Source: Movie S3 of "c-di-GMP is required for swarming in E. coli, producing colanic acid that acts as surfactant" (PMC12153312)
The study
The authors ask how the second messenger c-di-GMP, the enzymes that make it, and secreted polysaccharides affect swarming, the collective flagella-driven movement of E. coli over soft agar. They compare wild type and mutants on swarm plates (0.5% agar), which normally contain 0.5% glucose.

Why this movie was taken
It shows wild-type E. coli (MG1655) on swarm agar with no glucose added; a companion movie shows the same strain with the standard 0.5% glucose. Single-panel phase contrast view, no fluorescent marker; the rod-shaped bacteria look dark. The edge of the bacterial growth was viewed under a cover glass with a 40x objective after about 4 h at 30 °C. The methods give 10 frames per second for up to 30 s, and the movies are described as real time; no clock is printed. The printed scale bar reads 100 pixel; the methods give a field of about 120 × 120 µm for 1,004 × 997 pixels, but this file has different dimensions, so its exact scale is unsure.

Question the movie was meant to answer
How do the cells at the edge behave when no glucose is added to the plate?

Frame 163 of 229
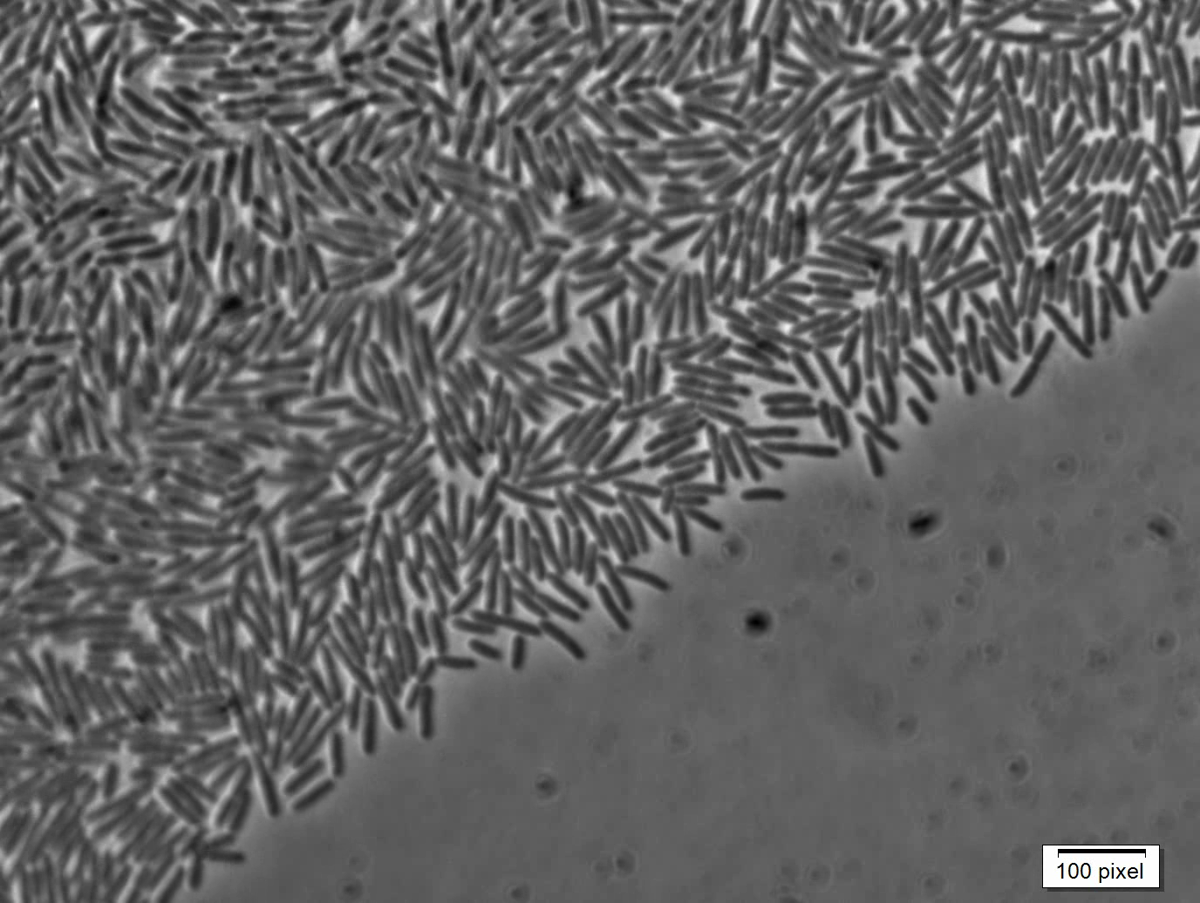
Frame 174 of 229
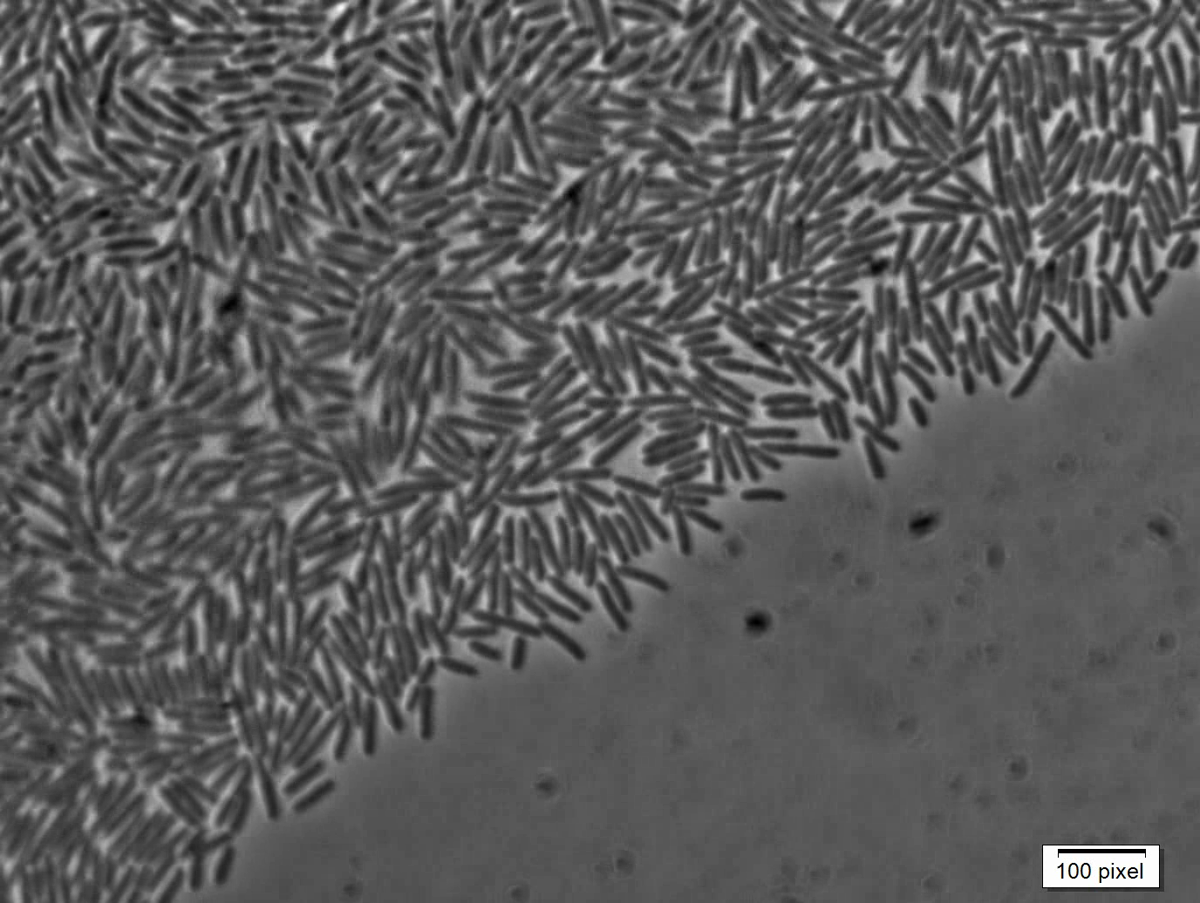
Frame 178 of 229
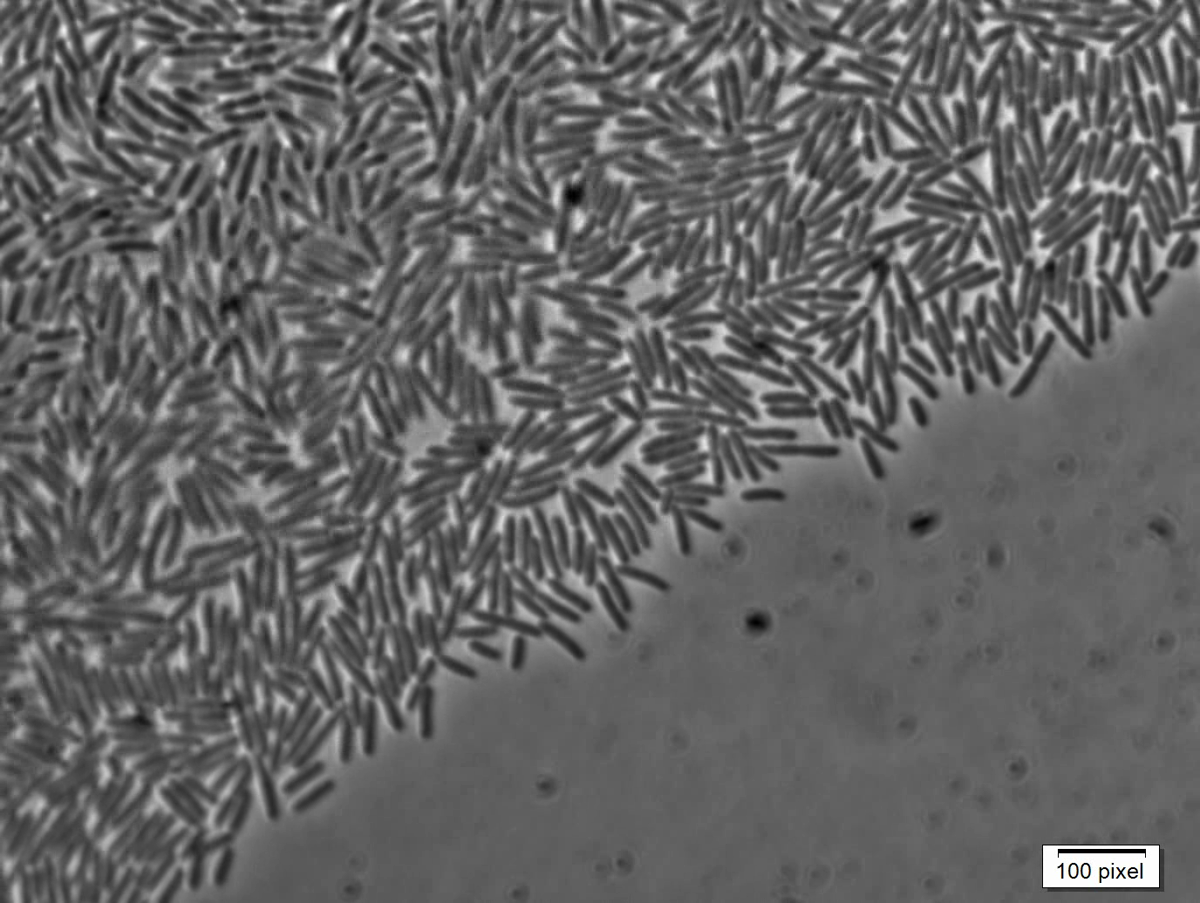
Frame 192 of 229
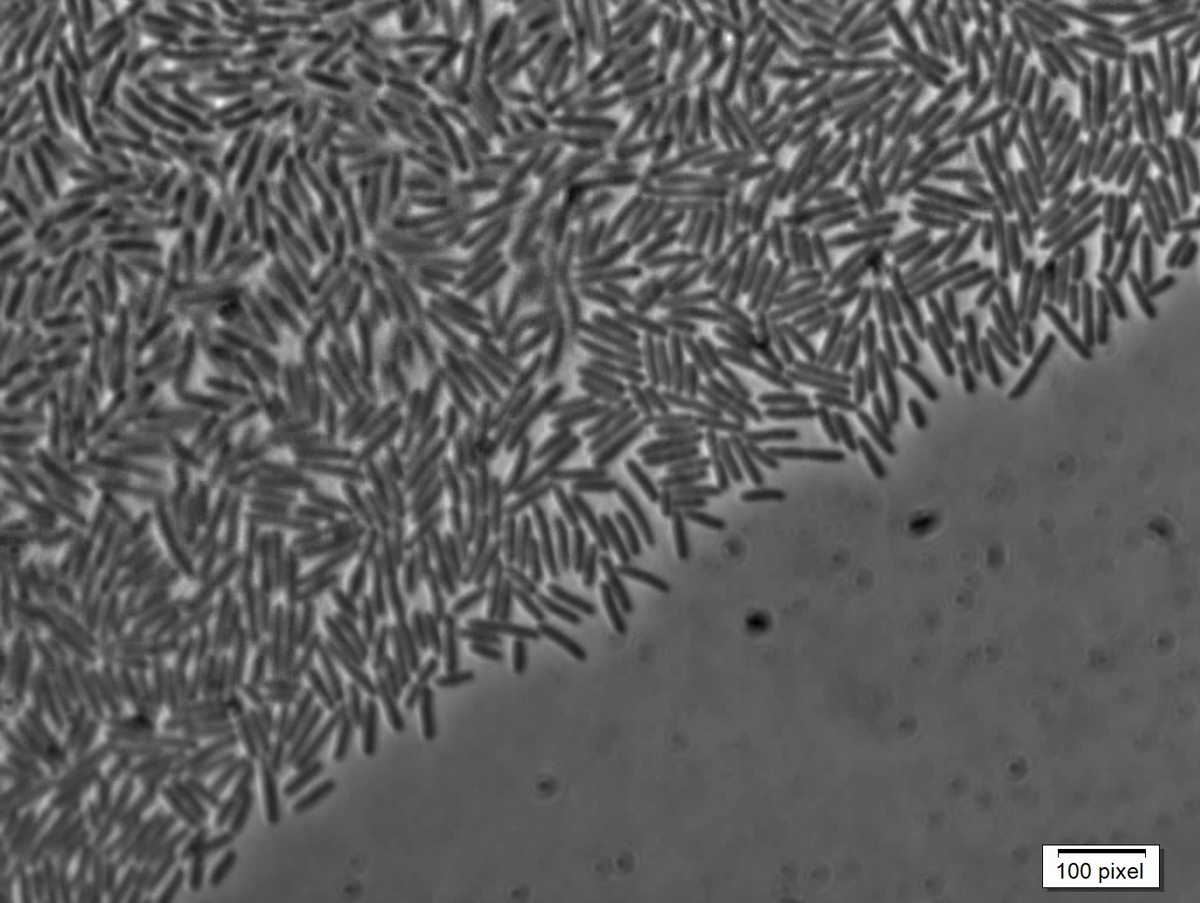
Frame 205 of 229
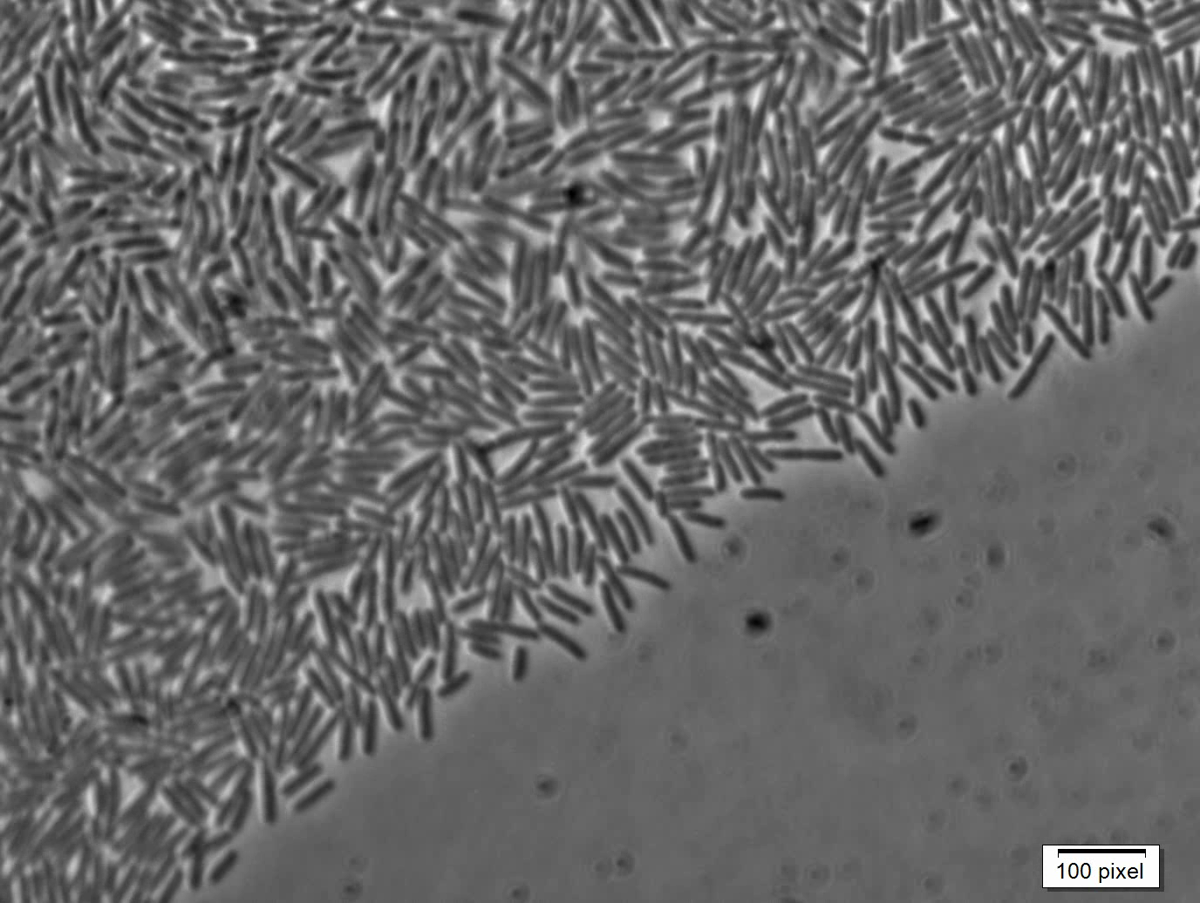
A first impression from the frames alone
Outward displacements at the edge are kept: the front may creep by local irreversible steps. Frames show an edge cell shoved outward by about a quarter of its length when a rod slides in behind it. It does not spring back, and then creeps slightly farther. The front as a whole gains only about a fifth of a cell length in 23 s. An elastic meniscus would be expected to push the cell back once the shove ends, although here the pushing rod stays in contact. Inference: swarm pushes may advance a pinned fluid edge by rare, retained steps, like a ratchet, with most pushes lost in packing.

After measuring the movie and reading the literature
Swarm-edge cell stays shoved out; ratchet not shown
One E. coli cell at the colony edge is pushed outward and stays out with its pusher still behind it, but 8 of 13 quick outward moves of edge cells in the movie had no cell close behind, one neighbour later slid fully back, and most of the slow edge advance is creep, so a push-driven ratchet is not shown.

The decisive test could not be run: the rod that shoves the named cell never leaves, so nothing shows whether the fluid edge would have pushed the cell back. The fluid edge itself is not imaged.

The event is real for that one cell. A rod arrives behind it at frames 178-182; its centre moves outward about 8 pixels, near a quarter of a 35-pixel cell, then another 9 by frame 229. But it was already moving outward before contact, and earlier in the movie it had moved inward by 8-10 pixels.

The slow gain of the front is also real, about 10 pixels by the outermost-cell envelope. The marks on the bare agar cannot check stage drift because they are dirt in the optics, in the same place in every file. The commonest displacement of rim patches is instead near zero at two time lags, which argues against a rigid drift of that size, though 1-3 pixels cannot be excluded.

Does the front advance by retained pushes? Three counts speak against it. Of 13 quick outward steps, 8 had no cell close behind, using the focal shove to set what contact looks like. Quick steps supply about 28% of net rim motion; the rest is creep. Five of 21 outward excursions lost more than half, and the focal cell's neighbour moved out nearly 12 pixels at its tip by frame 206 and lost all of it by frame 220. Outward steps did not follow raised activity behind the cell, a weak test.

Some results favour retention. Outward events outnumber inward 13 to 5, and all 8 steps without a close neighbour behind kept at least 0.55 of the move for 7-20 frames. That is awkward for a purely elastic edge, but motile or stuck cells would also stay. In the wild type with glucose, 5 of 8 such steps kept less than half, and there is no net advance; the ΔdgcO movie is one-way outward. S1 and S4 are the same file, so only two distinct comparisons exist.

The best reading is that rods at the rim, in a film under a cover glass, move both ways while parts of the rim creep outward. Why they creep is untested. The source paper uses the movie only to say that cells are motile without glucose; Figs 1, 5 and 6 do not show edge mechanics. Surface-tension barriers that give way locally are already described at colony scale.

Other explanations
1. Push-driven ratchet on a pinned fluid edge. For: 13 outward against 5 inward events; short-window retention; S2 has no inward steps. Against: 8 of 13 steps without a cell close behind, steps about 28% of net motion, 5 of 21 excursions lost more than half, one full return, no link to rear activity (weak test). About 10%.
2. Plastic edge (contact-line hysteresis) without pushes being the driver. For: 8 of 8 unsupported steps kept at least 0.55 over 7-20 frames in the main movie. Against: in S1, 5 of 8 unsupported steps kept under half; the neighbour's later return; a motile or agar-stuck cell would also stay put. About 20%, not exclusive.
3. Elastic meniscus pushing cells back. For: the return at frames 206-220. Against: the retained unsupported moves; that return includes rotation. About 10%.
4. Film spreading under the cover glass, or growth. For: steady rim average and gradual stretches, cover glass in Methods. Against as sole cause: patchy, and absent in S1/S4. About 40% as contributor, not exclusive.
5. Stage drift as the whole advance. Against: modal displacement near zero, an unmoved stretch of rim. For: few strictly unmoved long tracks. About 5%; a 1-3 px share is possible.

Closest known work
PMC4616241 (opened, passages), the nearest: B. subtilis colonies held by water surface tension until the barrier is breached locally; cites water about 30 µm ahead of an E. coli swarm edge. Same: fluid edge restrains cells and gives way locally. Differs: colony scale over hours, no single-cell displacements in the passages read. Left as new: counts of single edge-cell moves kept or lost, 13 events in one movie.
PMC6491038 (opened, passages): swarm front as a capillary ridge advancing at constant speed through growth and fluid uptake. Same: front mechanics. Differs: continuous, no cell-scale moves.
PMC7326100 (abstract only): jammed E. coli swarm cells escape by reversing.
PMC4613199 (abstract only, a check onward searches, e.g.): film flow on a B. subtilis swarm.
Work on E. coli swarm-edge cells that pause and return is recalled from memory; the id tried was not in the open collection, so it is a lead only.

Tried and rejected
Drift from agar marks: the marks are in the optics. S4 as an independent glucose control: identical to S1. First focal-cell tracker merged cell and pusher after frame 186; replaced by stricter one, which lacks some frames between 188 and 215. First drift script failed on an argument. Rear-activity test: no link, few events, no positive control. A 20-frame retention window overstates permanence, since one event kept at 20 frames was lost by about 30. Absolute speed not given: scale unsure. No paper on retained steps of swarm-edge cells appeared in the searches.

